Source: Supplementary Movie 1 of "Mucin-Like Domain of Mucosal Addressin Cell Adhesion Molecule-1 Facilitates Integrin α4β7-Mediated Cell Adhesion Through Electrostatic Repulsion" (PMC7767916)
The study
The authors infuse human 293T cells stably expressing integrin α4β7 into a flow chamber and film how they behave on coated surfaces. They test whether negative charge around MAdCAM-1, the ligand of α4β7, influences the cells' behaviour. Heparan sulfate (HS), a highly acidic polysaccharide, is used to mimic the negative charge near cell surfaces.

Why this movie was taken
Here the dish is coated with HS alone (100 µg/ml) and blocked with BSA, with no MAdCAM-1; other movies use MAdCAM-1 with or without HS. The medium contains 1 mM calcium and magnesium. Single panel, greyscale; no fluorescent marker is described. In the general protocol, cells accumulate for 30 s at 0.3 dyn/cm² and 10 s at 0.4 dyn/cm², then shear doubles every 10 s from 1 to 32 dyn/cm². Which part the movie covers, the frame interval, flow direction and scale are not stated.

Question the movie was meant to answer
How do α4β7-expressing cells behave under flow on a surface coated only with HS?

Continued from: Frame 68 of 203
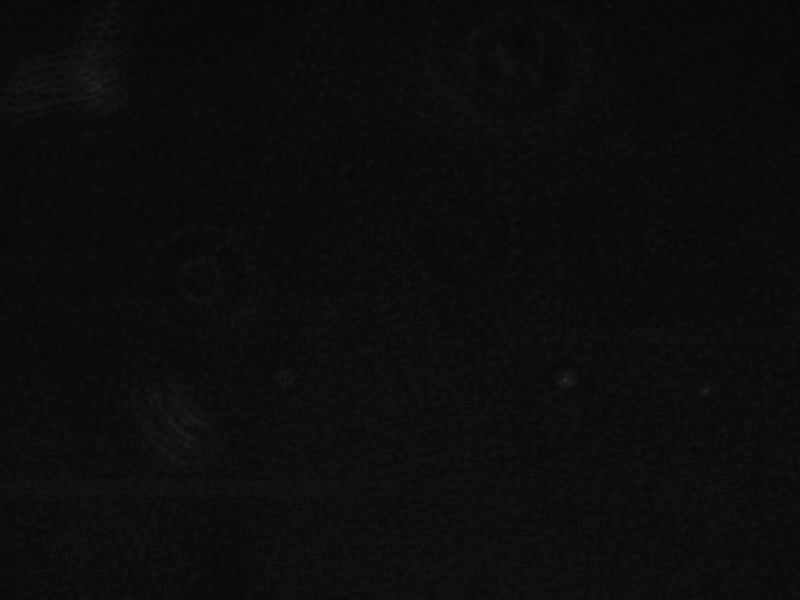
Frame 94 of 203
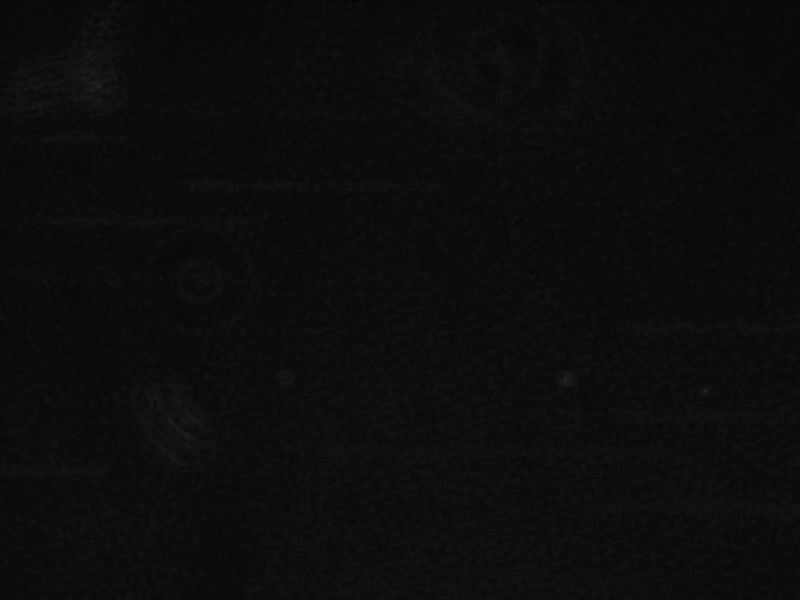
The few α4β7 cells still arriving travel in what is probably faster flow, and heparan sulfate holds none of them. Their number stays low and fluctuating, usually around five to eight faint streaks at a time. Those lying wholly in view mostly span a quarter to over 40% of the field, several times the shortest streaks at the start.

Loss of slow cells near the floor could lengthen the average streak without any change in flow. Some of the long streaks, however, are narrow and fairly well defined, suggesting cells near the focal plane rather than high above it, so a rise in shear looks more likely, as the general protocol would produce. Sparse numbers and an unknown exposure keep this provisional.

No new round cell appears or persists. The small body that slid at flow onset keeps its hold under this flow, while the other marks hold still. Faster transit leaves still less time for bonds to form, so this stretch adds little about capture beyond the earlier, slower passage.

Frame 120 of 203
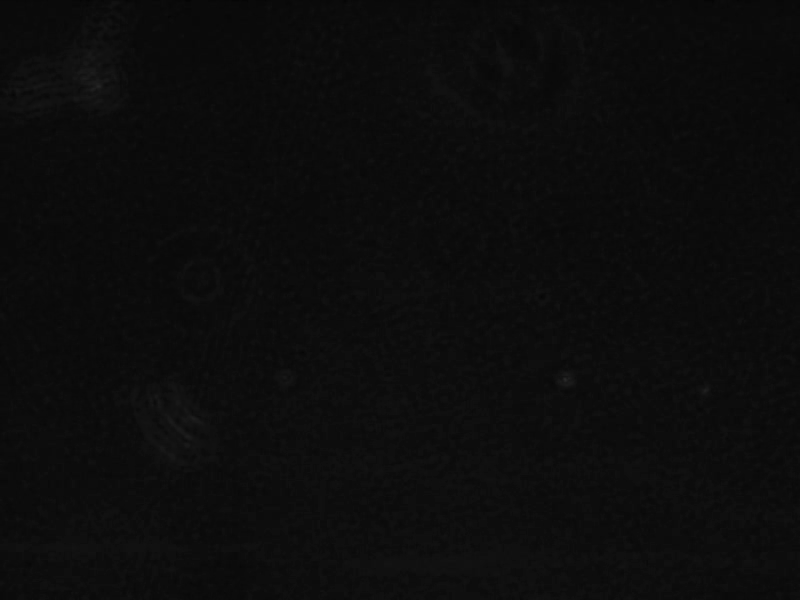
The α4β7 cells still pass over heparan sulfate without being held, and those still visible probably remain in the faster flow proposed in the last note. A few faint streaks, usually three to six, appear at a time, including at the end. Those wholly in view often span roughly 35–50% of the field, and almost no short streak marks a slow cell near the floor. That fits sustained higher shear, but the streaks are too weak and variable to show a further stepwise rise.

The apparent thinning may overstate the loss of cells, because faster motion spreads each cell's light towards the background. An arrested cell would be easier to see, since its light would stay concentrated, yet no new round body appears and the fixed marks are unchanged. The absence of lasting arrest is therefore firmer than the cell count, though brief tethers at this speed would go unseen. Without MAdCAM-1, the integrin still shows no visible hold.

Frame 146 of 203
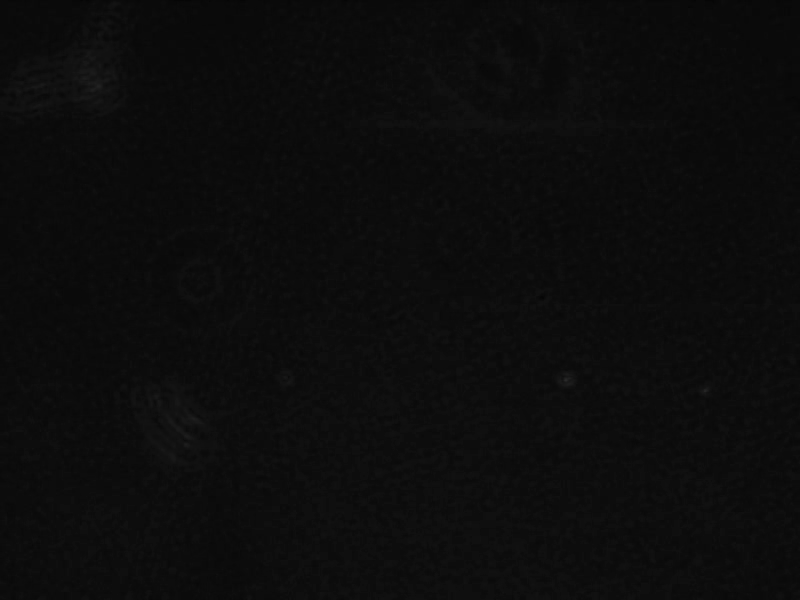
The heparan sulfate surface gains no α4β7 cell as the sparse arrivals are swept across it, probably through another rise in flow. Cells do not stop arriving in the first half of the interval: soon after frame 122 their streaks become longer and fainter, several spanning two-thirds to four-fifths of the field, where 30–50% was usual just before. At about the same time the small attached body is nudged downstream by roughly a twentieth of a cell diameter while the neighbouring speck stays put, as stronger drag on a compliant attachment would produce.

The clearest late streaks span only about 30–45% of the field. That argues against a simple steady climb in speed, although these sharp streaks may come from the slowest cells, close to the floor, so too few cells pass to set the flow level at the end.

No round body is left behind. With so few cells crossing at such speed, this stretch hardly tests new capture. It mainly confirms that, without MAdCAM-1, no adherent population has built up on the negative charge alone.

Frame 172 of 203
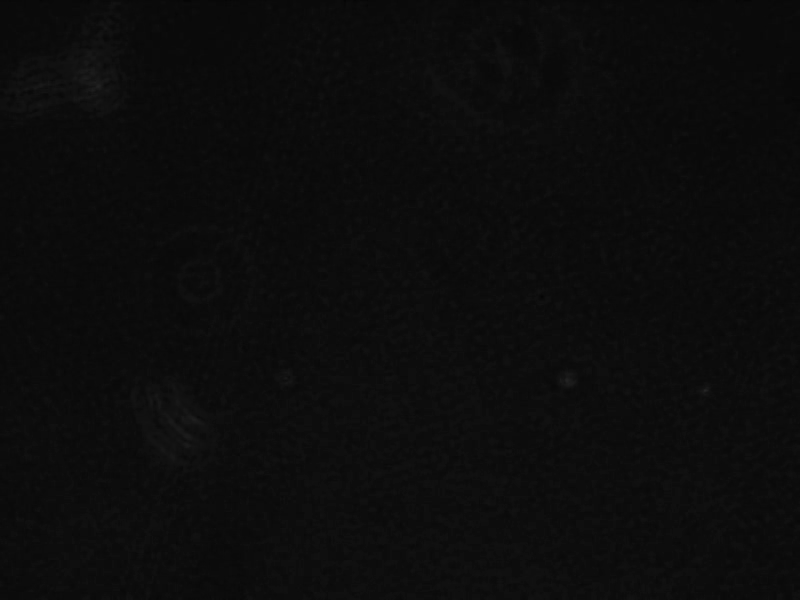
The last α4β7 cells cross heparan sulfate in flow that probably rises sharply, and none is left on the surface. Until the mid-150s a few sharp streaks still span about 35–45% of the field. From about frame 161 streaks are longer and fainter, several running most or all of the way across, and in one frame a dense band of them crosses together, probably a pulse or clump of cells. Cells are therefore still arriving, but spread almost too thinly to see.

The small attached body gives independent evidence of stronger drag. It had been nearly still, then from about frame 163 it creeps downstream by roughly a tenth of a cell diameter, while the neighbouring speck does not move. It yields without detaching, so it is a real object held to the floor, not an optical mark, though what it is and what holds it remain unknown.

A newly arrested cell would stand out as a compact body, and none appears. Sparse, very fast cells barely test new capture.

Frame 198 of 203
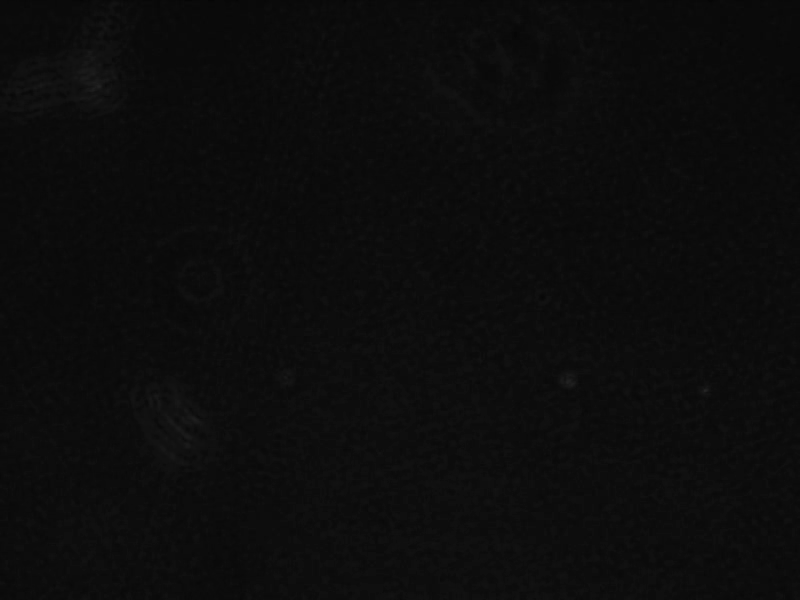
The heparan sulfate surface carries no newly held α4β7 cell, although sparse cells probably still race across it. Very faint, narrow streaks appear about once every frame or two, several spanning 60–80% of the field, so the supply has not quite run out and the flow remains very fast. Such cells are visible only as traces and have almost no time to bind, so this stretch says little about capture.

The small attached body keeps creeping downstream, by about another tenth of a cell diameter, yet it does not let go. A holdfast that stretches or slips slowly under load would behave this way.

The floor records the outcome of the earlier, busier flow: very many cells crossed, a few paused briefly at the outset, and none left a lasting body as bright as an intact cell. Negative charge alone therefore gave these cells no visible stable foothold, as expected if α4β7 needs MAdCAM-1 to resist drag. That does not rule out heparan sulfate modifying α4β7 bonds when the ligand is present. The one dim attached body cannot be assigned to either.

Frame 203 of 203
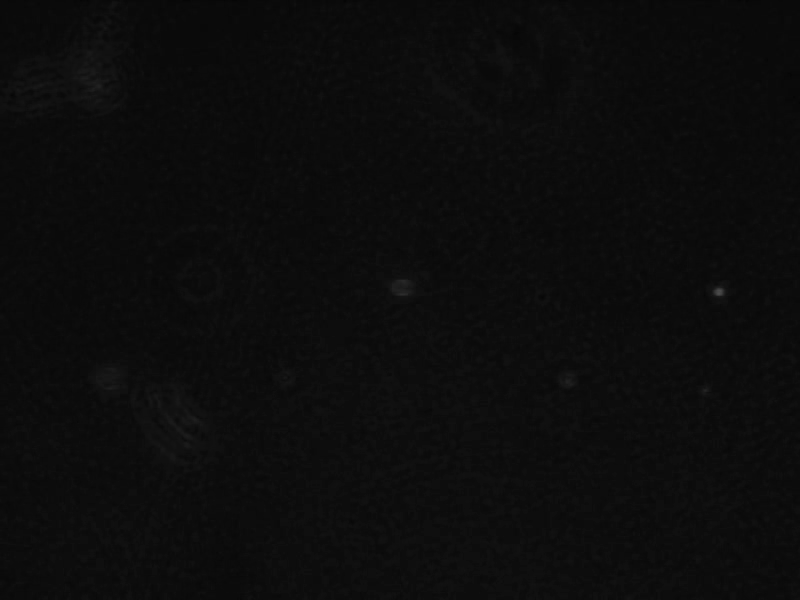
The flow has probably slowed sharply or stopped, so α4β7 cells still in transit become visible over heparan sulfate. Three bodies appear together in the final frame alone, with nothing definite in those places just before. One is compact and sharp, one slightly drawn out along the flow as if still drifting, and one broad and faint, so they probably lie at different heights. Simultaneous capture of three cells after a long run with none is much less likely, especially with one still smeared, but a single frame cannot show whether any is held by the surface.

The small attached body supports the loss of flow. After creeping downstream for some 40 frames it springs back by a little under a tenth of a cell diameter in this same frame, about a third of that creep, while the other fixed marks stay put. Its attachment is therefore partly elastic, stretched by drag and now released.

The frame also shows that a stationary or slow cell is easily seen, which strengthens the earlier absence of lasting arrest. Without MAdCAM-1, negative charge alone gave intact α4β7 cells no visible stable hold while shear was applied.

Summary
Integrin α4β7 slows cells by forming bonds with MAdCAM-1 that resist fluid drag. This surface offered only heparan sulfate, so the movie tests whether negative charge can replace the ligand. In frame 1, dozens of round 293T cells lie singly or in small clusters. By frame 3 most are streaming; four hold briefly, then leave by frame 4, while one dim ringed body slides a cell diameter and stays. In frames 7–16 cells cross rapidly. Traceable slow cells advance about seven to eight streak lengths per frame, consistent with steady transport at different heights in the shear gradient. The supply thins from about frame 11 and is sparse by frame 25, but cells keep arriving to the end. Streaks lengthen around frames 63, 123 and 163, which suggests faster flow, although the lengths do not rise steadily and shear cannot be measured. Three bodies appear in frame 203, probably as flow stops. No population of adherent cells builds up. The frame interval is unstated; in the companion MAdCAM-1 movies held cells jump about every 20 frames, so if the protocol's 10 s steps apply, a frame is probably about half a second.

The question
On heparan sulfate alone, α4β7 cells are carried away by flow, with brief retention at the start but no clear rolling or accumulation. The movie answers this clearly for stable adhesion: frames 3–5 show clearance, frames 7–16 show many cells passing uncaught, and no bright round body persists before frame 203. The companion movies show what capture looks like: roughly 50 held bodies in view on MAdCAM-1 and 70 on MAdCAM-1 with heparan sulfate by mid-movie, against none here beyond small fixed specks.

It answers only partly for weak adhesion, because motion blur and sparse sampling could hide brief tethers. Later frames test capture poorly, with few, very fast cells. This movie alone cannot show whether heparan sulfate repels cells or modifies bonds to MAdCAM-1.

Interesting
First, four cells outlast their neighbours in frame 3. They could have weak contacts with heparan sulfate, or simply friction or nonspecific sticking. I am confident of the delay, not its cause. Faster imaging at low shear, using α4β7-negative cells, integrin blockade and heparinase, would separate these.

Second, the dim body that slides at flow onset stays attached to the end. It creeps downstream slightly, most clearly from frame 163, and springs partly back in frame 203, while its neighbouring speck never moves. It is therefore a real object on a compliant hold, and I am fairly confident of that. Whether it is a fragment, a damaged cell or unrelated debris is open; membrane and viability dyes would test it.

Third, the three bodies in frame 203 appear just as that body recoils, which together suggest that flow stopped and that fast flow had been hiding passing cells. This is likely, though one frame cannot exclude contact with the floor. Recording after flow stops, then restarting it stepwise, would show whether slow contact permits adhesion.

